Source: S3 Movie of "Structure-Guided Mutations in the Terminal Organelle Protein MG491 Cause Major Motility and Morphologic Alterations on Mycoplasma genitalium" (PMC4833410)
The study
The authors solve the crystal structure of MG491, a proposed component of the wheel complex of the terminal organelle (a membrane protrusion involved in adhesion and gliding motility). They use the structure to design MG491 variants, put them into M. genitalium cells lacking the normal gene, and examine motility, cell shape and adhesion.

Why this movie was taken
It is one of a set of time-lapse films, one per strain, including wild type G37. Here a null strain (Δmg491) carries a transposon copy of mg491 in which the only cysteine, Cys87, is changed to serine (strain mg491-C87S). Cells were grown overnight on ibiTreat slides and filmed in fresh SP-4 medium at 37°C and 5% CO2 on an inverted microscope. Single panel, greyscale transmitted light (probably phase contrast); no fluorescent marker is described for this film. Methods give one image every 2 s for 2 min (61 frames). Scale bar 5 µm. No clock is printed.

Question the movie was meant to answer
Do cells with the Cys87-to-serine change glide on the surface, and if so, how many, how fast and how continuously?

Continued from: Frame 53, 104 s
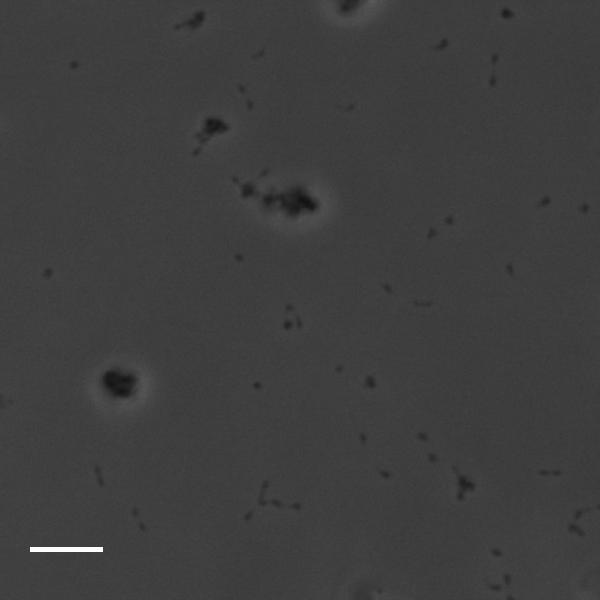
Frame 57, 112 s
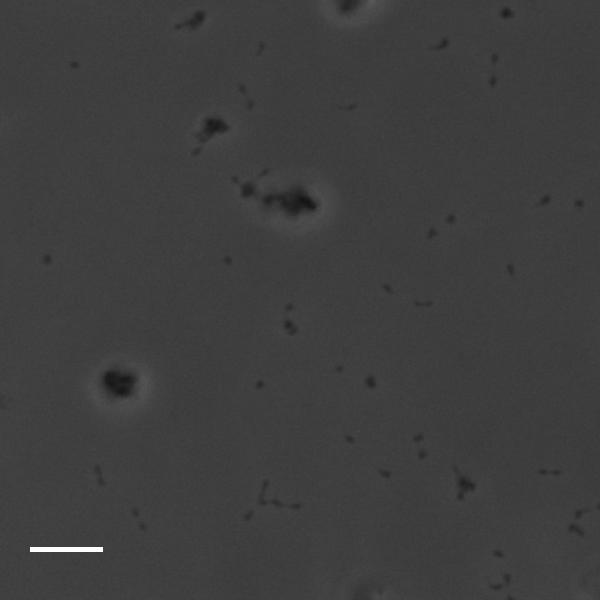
The C87S motor matches its fastest output so far in the lone cell left of the loose pair. After restarting, this cell sweeps about 1.6 µm of arc in 8 s (near 0.2 µm/s), tracing roughly half a circle while its long axis follows the turn. Its net travel is only about 1 µm, so the earlier pause left thrust intact.

The circling cell below the elongated clump covers about 1 µm (0.12 µm/s), going from toward the clump to away from it, and the lower member of the loose pair curves about 0.9 µm, closing the gap to 1.2 µm. The far-left cell advances 0.9 µm, and both the right-edge single and the small elongated cell near the upper edge about 0.5 µm. All of these turn anticlockwise. In a small trio farther below the clump, one cell newly sets off at about 0.1 µm/s, moves 0.7 µm and bends clockwise around its darker neighbour, perhaps steered by contact. The strain therefore has no single handedness, as the clockwise cell near the arched group, now almost at rest, had already shown.

The cell beside the round clump creeps, and large clumps hold.

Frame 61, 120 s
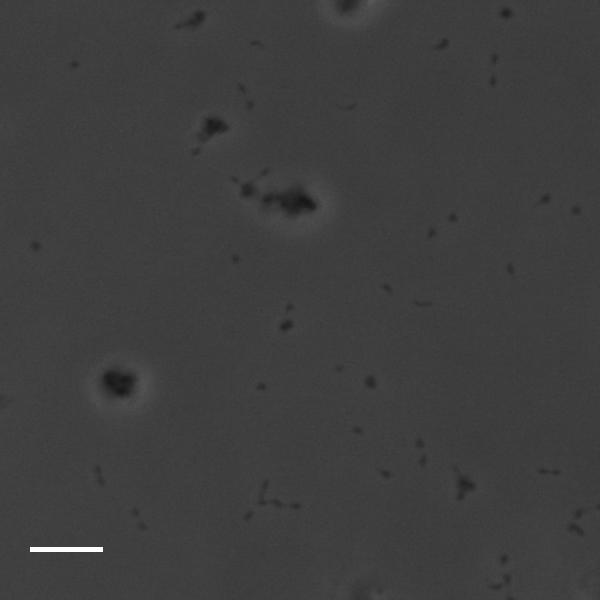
The C87S motor is still running as the film ends. The lone cell left of the loose pair holds its fast pace, about 1.5 µm of path in 8 s (0.18 µm/s), in even steps through nearly half a loop. The circling cell turns from leaving the elongated clump to heading back toward it over about 1 µm (0.13 µm/s), its steps shortening. Both keep their usual turning sense. The far-left cell advances 1.2 µm, and the small elongated cell near the upper edge moves 0.6 µm, bringing its loop round to about 0.3 µm from where it set off. In the trio, the moving cell swings on clockwise around its darker neighbour until the two nearly merge, so contact or a tether probably steers it.

The free cell near the arched group resumes its clockwise curve for about 0.5 µm. Both members of the loose pair shift only about 0.4 µm, the lower one nearly stopping.

Over two minutes, a minority of cells glide at about 0.06–0.2 µm/s, mostly in curves of either handedness, with stops that are often reversible. The Cys87 thiol is therefore dispensable for gliding; whether motile fraction and mean speed equal wild type needs the G37 film. Cells and clumps that stayed still could be immotile or mechanically held.

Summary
*M. genitalium* glides by gripping the surface with adhesins on a polar terminal organelle whose inner core probably meets the motor at the wheel, where MG491 is proposed to sit. In strains lacking MG491 the organelle sometimes breaks off and glides alone (PMC4923136), so the wheel also ties organelle to body. The organelle is unresolved here, so that mechanism comes from other work.

Several C87S cells were gliding by 8 s, with opposed headings beside still neighbours. The cell below the elongated clump circled at about 0.11–0.2 µm/s, paused near 60 s, restarted by 66 s and ended under 1 µm from its start. The far-left cell glided to 8 s, stood almost still from about 10 to 46 s, then ran at about 0.14 µm/s around a loop some 3 µm wide. The lone cell left of the loose pair started at about 28 s, rested from 82 to 98 s, then ran at about 0.2 µm/s. The loose pair's lower member rested from about 20 to 38 s. A clockwise circler in the right half stopped by about 54 s and did not restart. A small cell near the upper edge was still until about 80 s, then traced one loop. In the arched group, one cell lost its bridge to a neighbour and shifted about 1 µm. Large clumps and most strings stayed anchored throughout.

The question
Yes, C87S cells glide, so neither the thiol nor a disulfide through it is essential. Some ten cells moved appreciably, a minority of those present. Counting only well-separated cells, 7 of 20 glided here, against 41 of 59 in the G37 film, 13 of 40 in the film of the null strain carrying normal *mg491*, and none of 9 in the ΔNt film. Mean speed while moving was alike: about 0.09 µm/s here, 0.10 in G37 and 0.08 in the complemented strain. These speeds come from smoothed tracks, which shorten tight loops; published wild-type values are 0.15 µm/s and 94% motile (PMC2759538). Gliding was intermittent: several cells stopped for about 10 to 40 s and resumed.

So the mutant motor runs about as fast as normal, and its motile fraction resembles that of the complemented strain rather than G37. One field per strain, with many clumps here, cannot prove either point, and two minutes cannot separate immotile from paused.

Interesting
1. Each glider keeps its own turning sense, even through a stop, but the strain has no common one: seven cells turned anticlockwise and four clockwise, and G37 cells are also mixed. This suggests an organelle-body angle fixed within each cell. In *M. genitalium*, deleting the P65 orthologue MG217 changes gliding direction, probably through that angle (PMC4923136). Confidence is good for constancy over two minutes, low for the cause. A fluorescent organelle protein in tracked cells and their daughters would test it.

2. Cells stop in place without drifting, then restart, the far-left one reaching full speed within one image. Attachment probably persists while the motor idles or adhesins release slowly. In *M. pneumoniae*, cells forming a new organelle also stop (PMC2759538), which might explain the long rests. The pauses are certain; their cause is unknown. Faster imaging would help, together with an antibody like one against *M. pneumoniae* P1, which stops and detaches moving cells but spares resting ones (PMC11984735).

3. A close pair right of the elongated clump spreads from about 0.8 µm (30 s) to 1.8 µm (120 s), mostly after 70 s, as one cell creeps off and the other holds. Gliding is thought to be the main force separating *M. pneumoniae* sisters (PMC8475190). The separation is clear, but sisterhood is a guess. Membrane dye and longer films, compared with a non-motile adherent mutant, would test it.

